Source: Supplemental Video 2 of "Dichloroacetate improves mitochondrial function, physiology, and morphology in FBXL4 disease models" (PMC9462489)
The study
The authors characterise animal and cell models of FBXL4 mitochondrial disease, a recessive multisystem human disorder, and test candidate drugs in them. One model is the C. elegans strain fbxl-1(ok3741), which carries a deletion in the worm counterpart of FBXL4; it is compared with N2 wild-type worms.

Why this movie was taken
It is the wild-type example for the body bend assay, in which locomotion on solid medium is scored by counting body bends per minute; the assay was done on day 1 of adulthood. A companion movie shows the mutant. This file is identified by its caption number; genotype is not printed in the frames. One untreated worm on an agar plate, seen in a single panel by transmitted light, with no fluorescent marker; grey levels report no molecule. Marks on the background sit at different positions in the first and last frames, so the plate or field of view appears to have been shifted during filming. The text at top left is a software watermark. No clock or scale bar is visible; frame interval and scale are not stated.

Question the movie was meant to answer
How does a wild-type adult worm move and bend its body on agar?

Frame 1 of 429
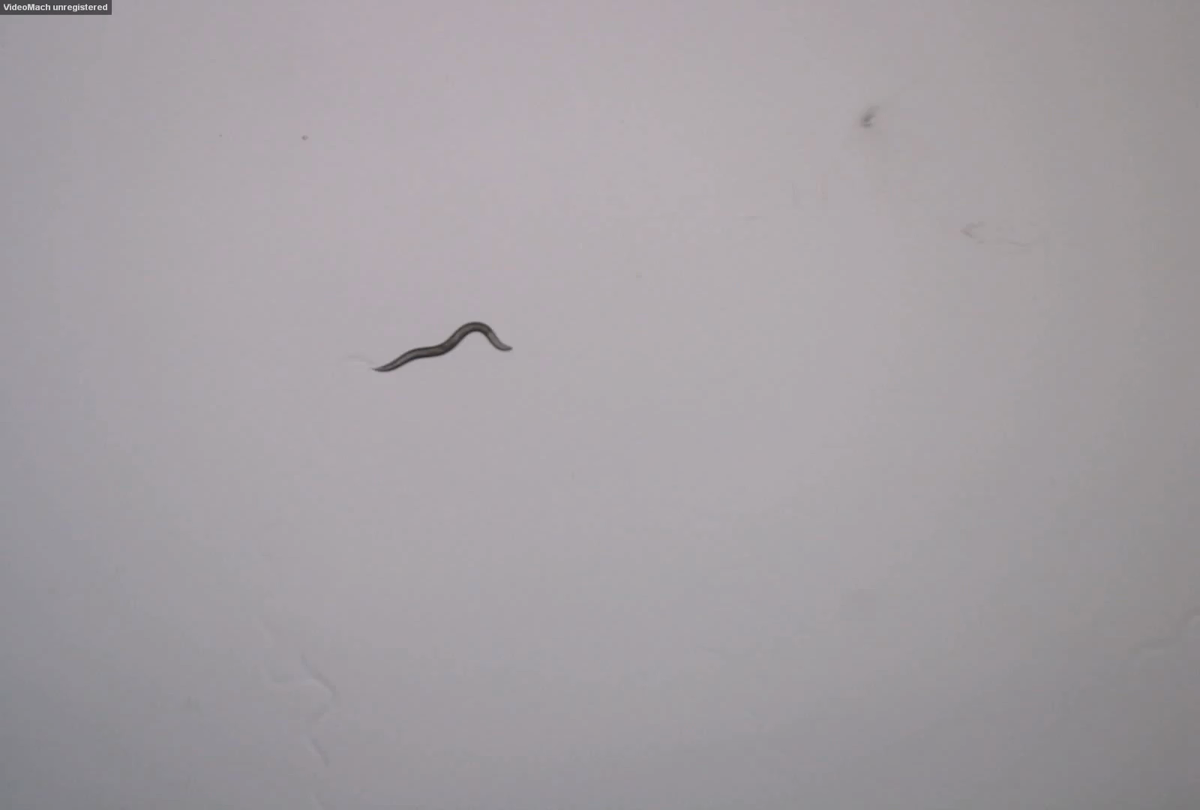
A young adult wild-type *C. elegans* lies on agar, its body held in the S-shaped posture of crawling. From other work, 95 body-wall muscle cells in four lengthwise bands pull on the cuticle against internal pressure. Cholinergic motor neurons contract one side while GABAergic neurons relax the other, so the body bends dorsally or ventrally; the worm lies on its side, so these bends sweep across the plate. In forward crawling, bends start near the head, and stretch-sensitive B-type motor neurons pass them tailward. A thin water film presses the worm onto the agar, which resists sideways slip, so backward-travelling bends drive it forward.

Each cycle costs ATP for myosin and calcium pumping, much of it from muscle mitochondria. FBXL4 normally restrains mitophagy in mammalian cells, so body bends per minute give a whole-animal readout of neuromuscular and energetic fitness, though not of mitochondria alone. This worm sets the healthy baseline.

Here one deep bend sits near one end and shallower, alternating curves run toward the other, so the muscle on opposite sides is probably active at different positions. The deeper bend and a faint trace beyond the opposite tip suggest the deeply bent end is the head, but a single frame cannot prove direction or movement.

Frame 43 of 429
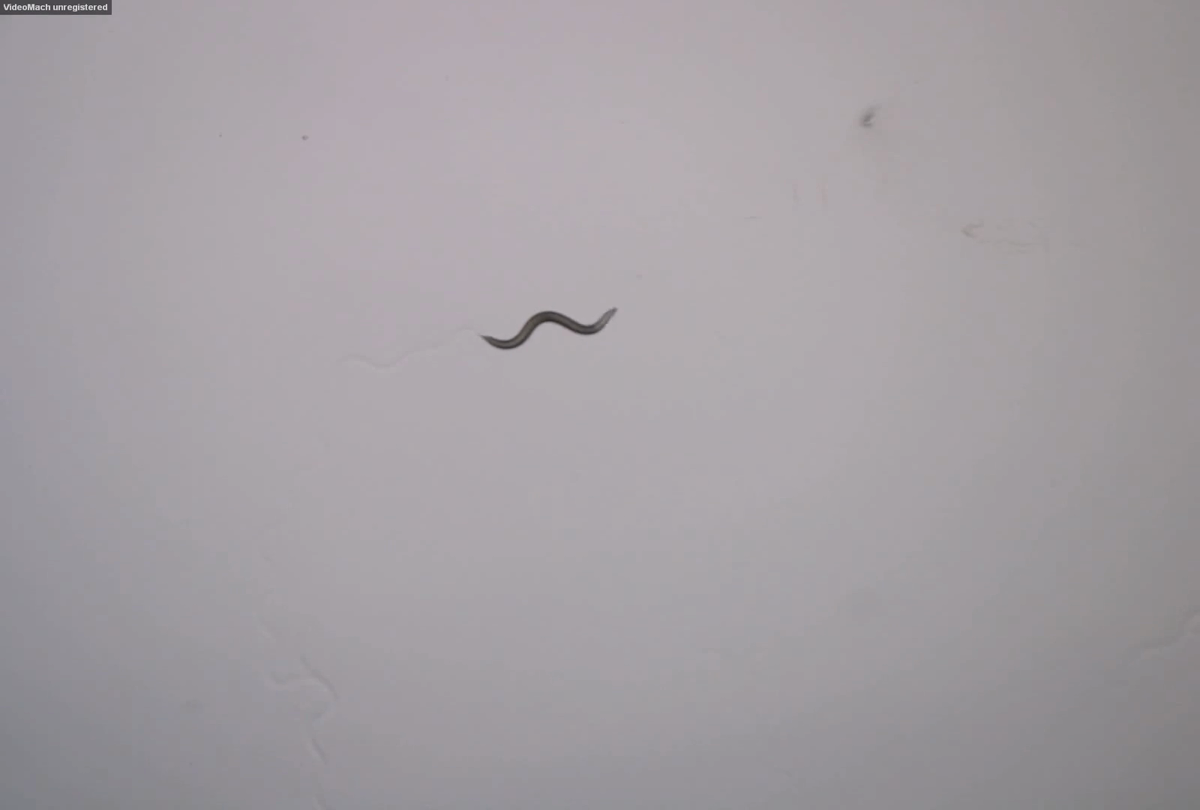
The worm is crawling forward, which confirms the head assignment: the deeply bent end leads, and its paler tip, probably the pharynx region, goes first. Plate marks stay fixed while the worm advances roughly two-thirds of a body length, leaving a longer sinuous groove behind the tail.

The head swings to one side, back, and over again, about one and a half cycles, and each swing starts a new bend. The crest that lay just behind the head at the start hardly moves on the agar; the body slides through it until it reaches the tail. So contraction is travelling tailward at nearly the speed the worm moves forward, with little slip. Head motor circuits probably set this rhythm, and B-type motor neurons pass each bend to the muscle behind.

The shallow posterior curves have been replaced by deeper alternating ones, so the wave now engages the whole body. Without a known frame interval, this cannot be converted to bends per minute.

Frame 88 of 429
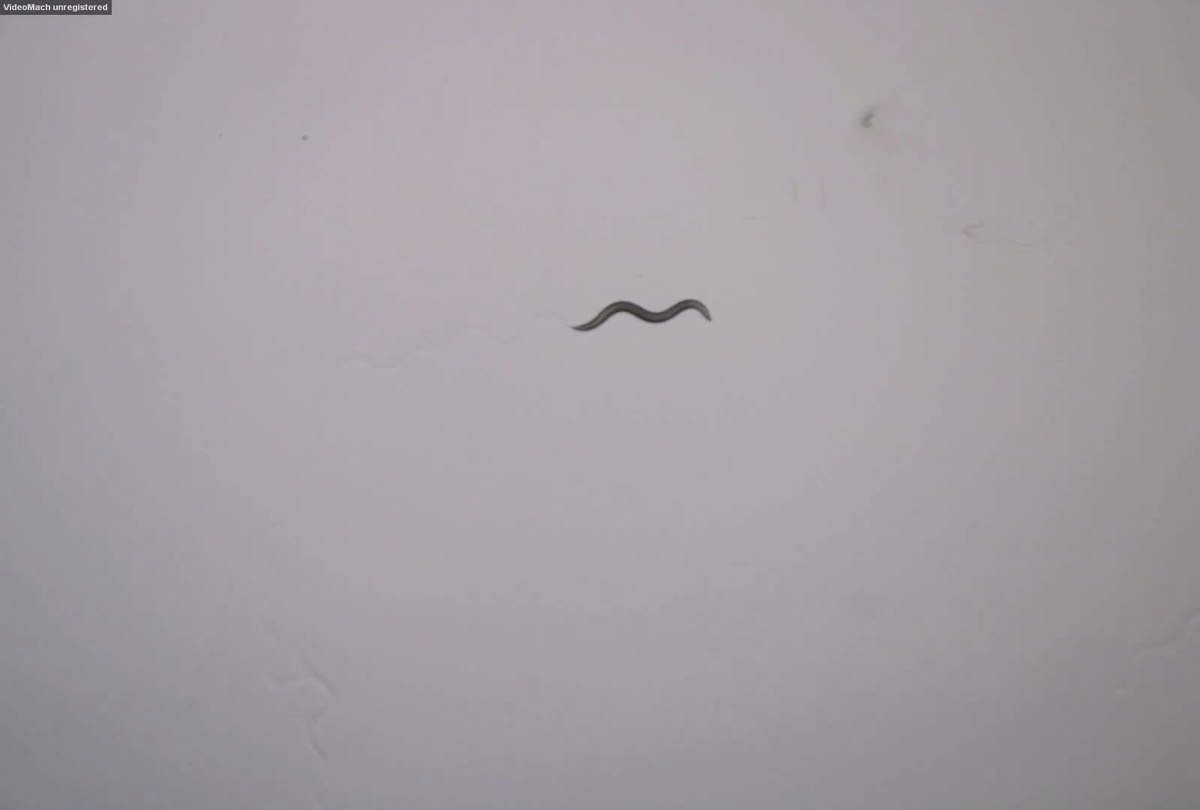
The worm keeps crawling forward without a reversal, but it falters partway. It gains about 0.6 body length, nearly two-thirds of that before frame 65. Its speed then falls to about a fifth of the peak near frame 56, lowest around frame 68, and only partly recovers by frame 88.

The head falters at the same moment. It curls into a new bend by frame 65, straightens out by frame 70 without completing it, then makes the same bend again, fully, by frame 75. With that repeat it still completes about one and a half swing cycles. While the head hesitates, the bends along the trunk almost stop moving tailward, so the whole wave slows together. The bends made afterwards are visibly shallower and closer together.

Grip still looks intact, because each crest and trough stays almost fixed on the agar until the tail slides past it. Sustained forward travel probably reflects AVB premotor interneurons driving the B-type motor neurons, with the backward circuit, including AVA, held quiet. A brief dip in that drive, or in the head rhythm, probably caused the hesitation; one dip is weak evidence for fatigue or energy shortage. It also shows why bends are counted over a full minute, and why an unfinished head bend should not be counted.

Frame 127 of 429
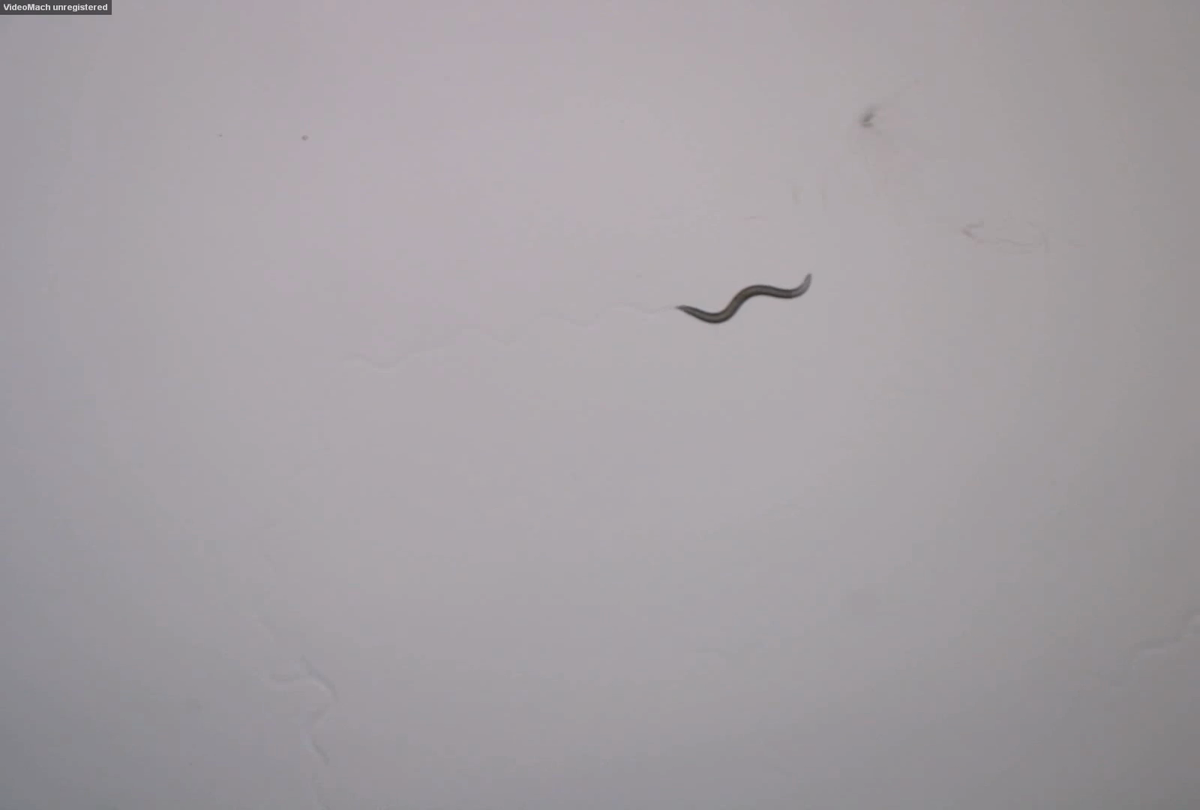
The worm recovers its speed without stopping or reversing, which supports the earlier reading that the slowdown was modulation of motor drive rather than fatigue. It gains about 0.7 body length. The tail creeps at first, then moves roughly one and a half times faster after about frame 107. The head rhythm quickens too: one slow swing across is followed by faster swings back and over again.

The change starts with a deeper head bend around frame 107. Its trough stays almost fixed on the agar while the body slides through, so by now the posterior muscle forms that same deep curve. The shallow bends laid down during the slow phase have passed off the tail.

That swing also tilts the body's line of travel slightly to one side, a gentle steering change. In other work, head motor neurons such as SMD and SMB shape bend depth and steering, and probably do so here. The view cannot show whether the turn is dorsal or ventral.

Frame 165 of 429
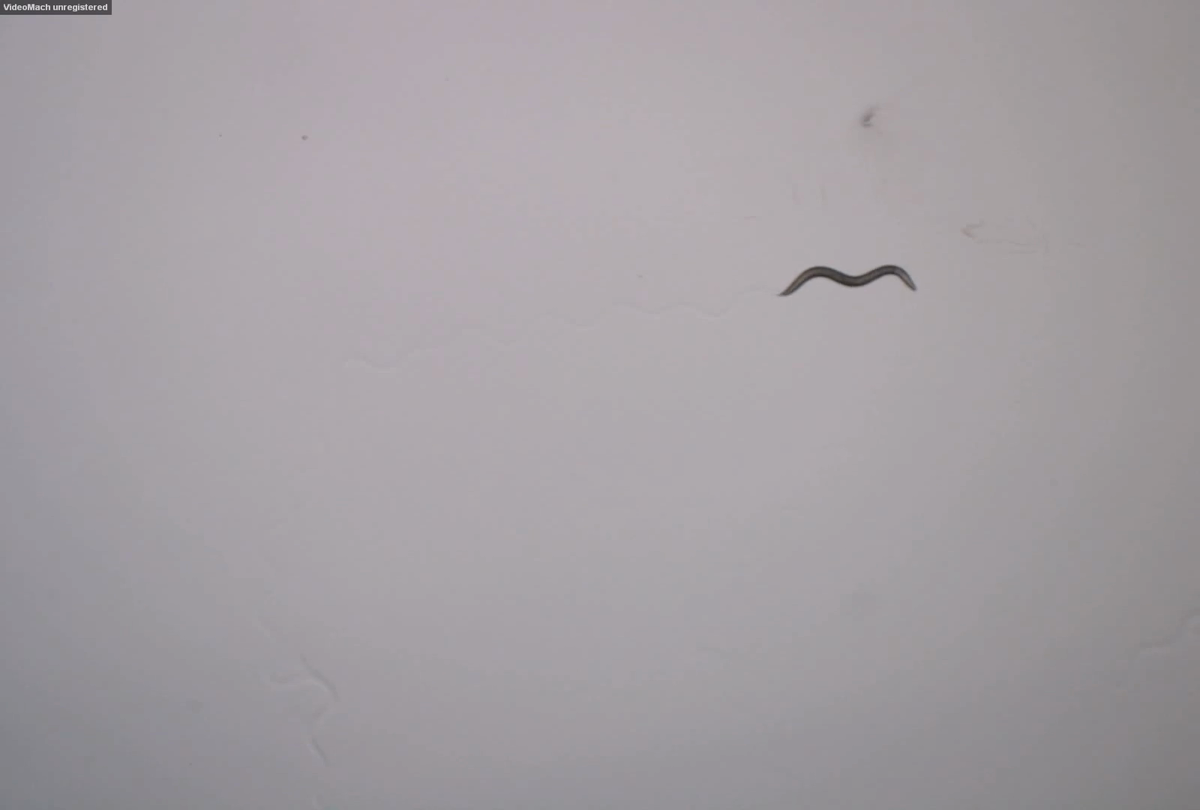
The worm keeps up a fast forward crawl, gaining about 0.7 body length with no pause or reversal, though it is fastest near frame 140 and eases afterwards. Its head makes roughly one and a half swing cycles, and matching head positions recur about 25 frames apart, so the head rhythm is sustained after the earlier recovery.

The crest formed behind the head near frame 140 stays almost fixed on the agar and lies in the posterior third by frame 165, as the head forms a new one just under half a body length ahead. The worm thus advances almost one wavelength per cycle, which fits tailward propagation with little slip. Muscle along the whole body is probably taking its turn as B-type motor neurons relay the bend.

The strong swing around frame 140 also turns the worm back from its earlier tilt, and the body lies nearly level by the end. That tilt was a brief deviation rather than a sustained turn, probably offset by a small bias in head-muscle drive toward the other side.

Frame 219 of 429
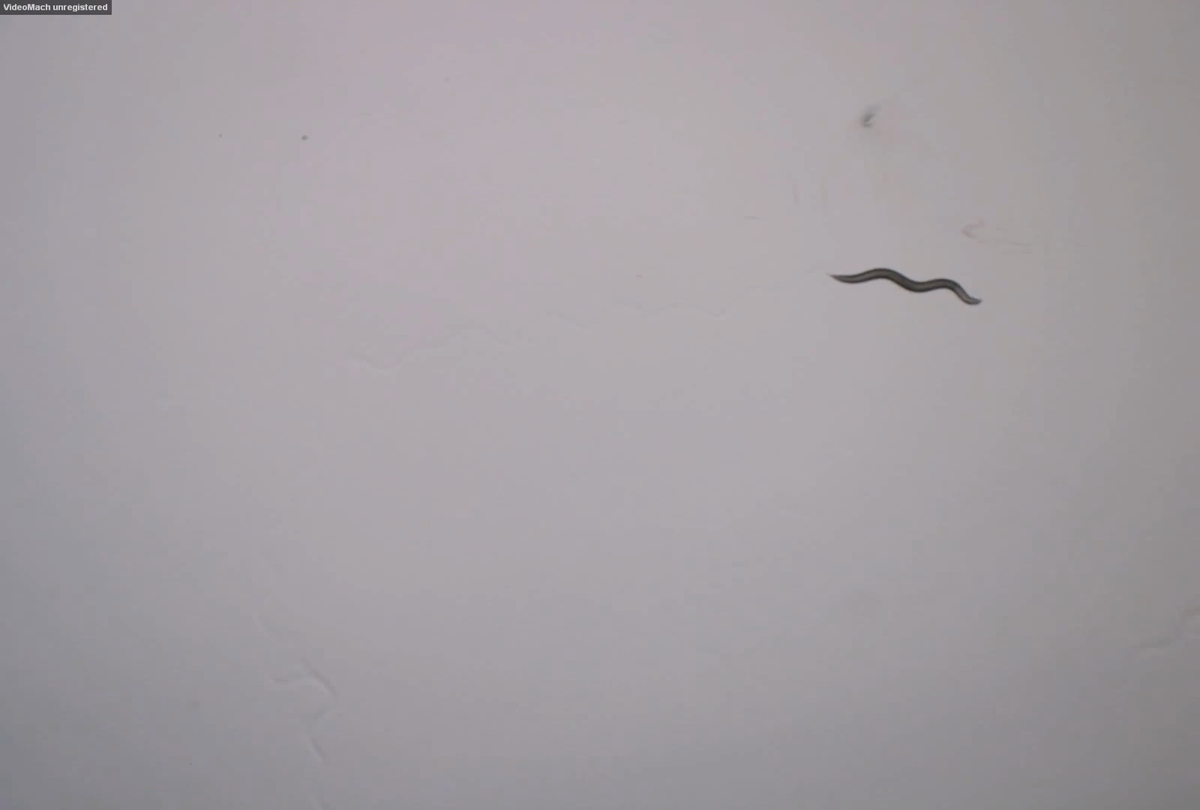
The worm nearly stops twice but never reverses, so its faster crawl was not sustained. Around frames 174–179 and again around 198–203, its trunk and tail hold almost still on the agar, at roughly a tenth of its fastest speed, and it creeps forward slowly between. It gains only about 0.4 body length over the interval.

During each arrest the whole wave halts together and the trunk keeps its bends; the body does not straighten. The head tip keeps moving: it holds a small bend at the first arrest, and at the second it starts a bend, partly straightens, and bends again. Muscle tone therefore seems to persist while the rhythm pauses. In other work, activity of the stop neuron RIS slows motor-neuron rhythm while posture is held (PMC6736843); that could act here, but nothing in this movie reports it.

Matching head positions near frames 174 and 219 put one swing cycle at about 45 frames, compared with roughly 25 before. The crest behind the head at frame 165 is still almost in place and now lies in the posterior body, so grip is intact. The newer bends sit closer together and look shallower, so the worm gains less per cycle, yet the head still curves tightly. Weak head muscle is thus an unlikely cause; paused or reduced rhythmic drive fits better, although muscle energy supply is not excluded.

The body also tilts slightly toward one side as the head steers a new path.

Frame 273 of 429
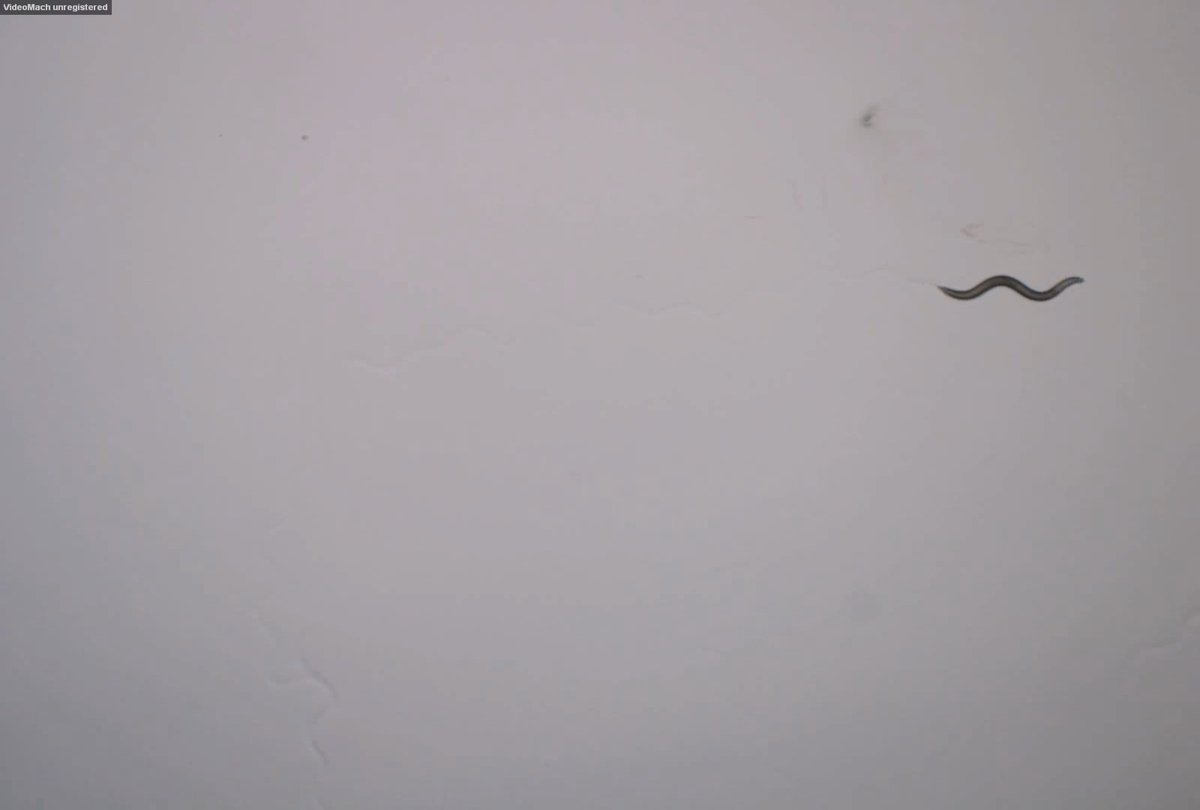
The worm speeds up again, with no reversal. This second recovery strengthens the case for varying motor drive rather than progressive fatigue, though it cannot show muscle energy supply directly. It gains about two-thirds of a body length, and it moves about twice as fast per frame by frame 267 as at the start. Matching head positions recur about 36 frames apart, between the earlier fast and slow rhythms of roughly 25 and 45.

The recovery follows a head swing that begins near frame 228. That swing is no larger than the one near frame 190, which led into an arrest, so a strong head bend alone does not explain the change; the rhythm has to keep running behind it. The trough it makes stays almost fixed on the agar and lies in the tail quarter by frame 273, as the shallow, closely spaced bends pass off the tail. Wider, deeper bends now fill the whole body, and the worm advances about one wavelength per cycle. Its gain in speed therefore comes from both a faster rhythm and a longer wave, with grip still intact.

The same swing steers the body back to nearly level, again correcting a brief tilt.

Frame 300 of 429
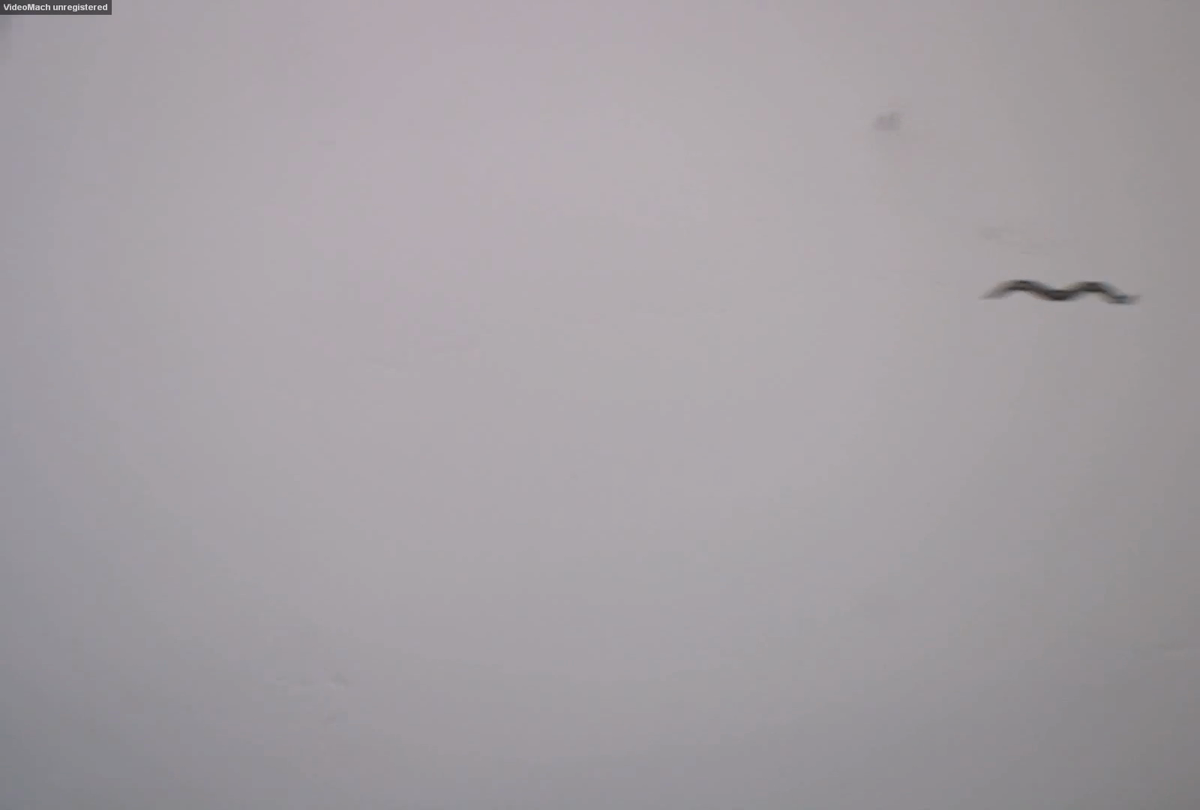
The worm nearly stops once more, then creeps forward, with no reversal. Around frames 278–281 its trunk and tail hold almost still on the agar with their bends in place. The head shows the same hesitation as before: it starts to curl over by frame 275, straightens by frame 279 without completing the bend, then makes it again, reaching a tight hook by frame 291. The jump and blur at frame 300 come from the plate or view being moved: the plate marks shift along with the animal, so this is not a burst of speed. Measured against those marks up to frame 295, the worm gains only about 0.15 body length.

From the hook the head sweeps back, and by frame 299 its tip is beginning to curl to the opposite side. The hook lays down a new crest about half a body length ahead of the mid-body crest, which hardly moves on the agar as the body slides through it. Grip and tailward propagation therefore remain intact, and crest spacing is little changed, so the lost speed mainly reflects a halted and then slow rhythm rather than a shorter wave. The deep hook shows that head muscle can still contract strongly, making weakness an unlikely cause; a brief dip in rhythmic drive from head and premotor circuits is more probable.

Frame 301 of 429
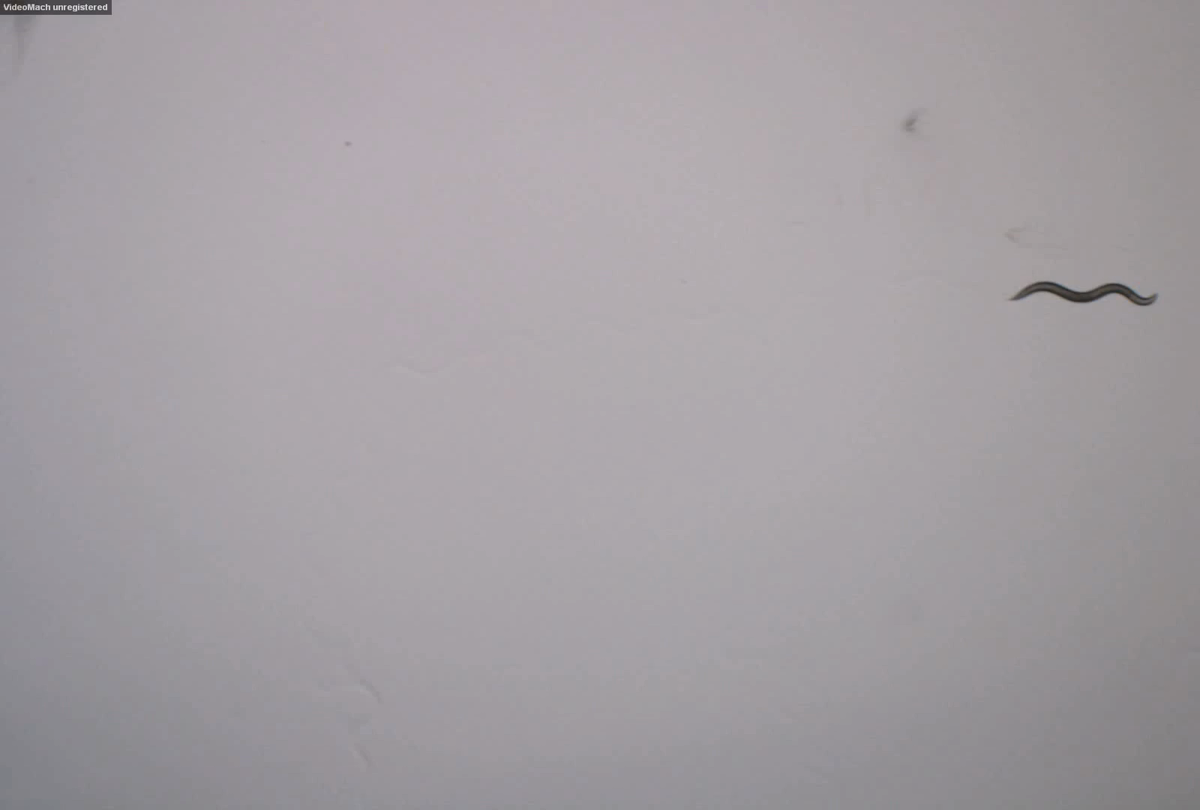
The worm makes no measurable crawling progress in this single frame step. It and the plate marks shift together by about the same distance, so the plate or view is still being moved and this is not a burst of propulsion.

The worm keeps its forward-crawling posture, now seen sharply: two crests about half a body length apart, a trough between them, and the pale head curled at the front. Muscle on opposite sides is therefore probably still active at alternating positions along the body, with the slow head swing under way.

In other work, a tap or jolt to the plate excites touch receptor neurons and often makes worms reverse, through AVA and related backward-command interneurons. No reversal is visible here, but one frame is too short to rule out a response; the direction of travel in the next frames will be the test.

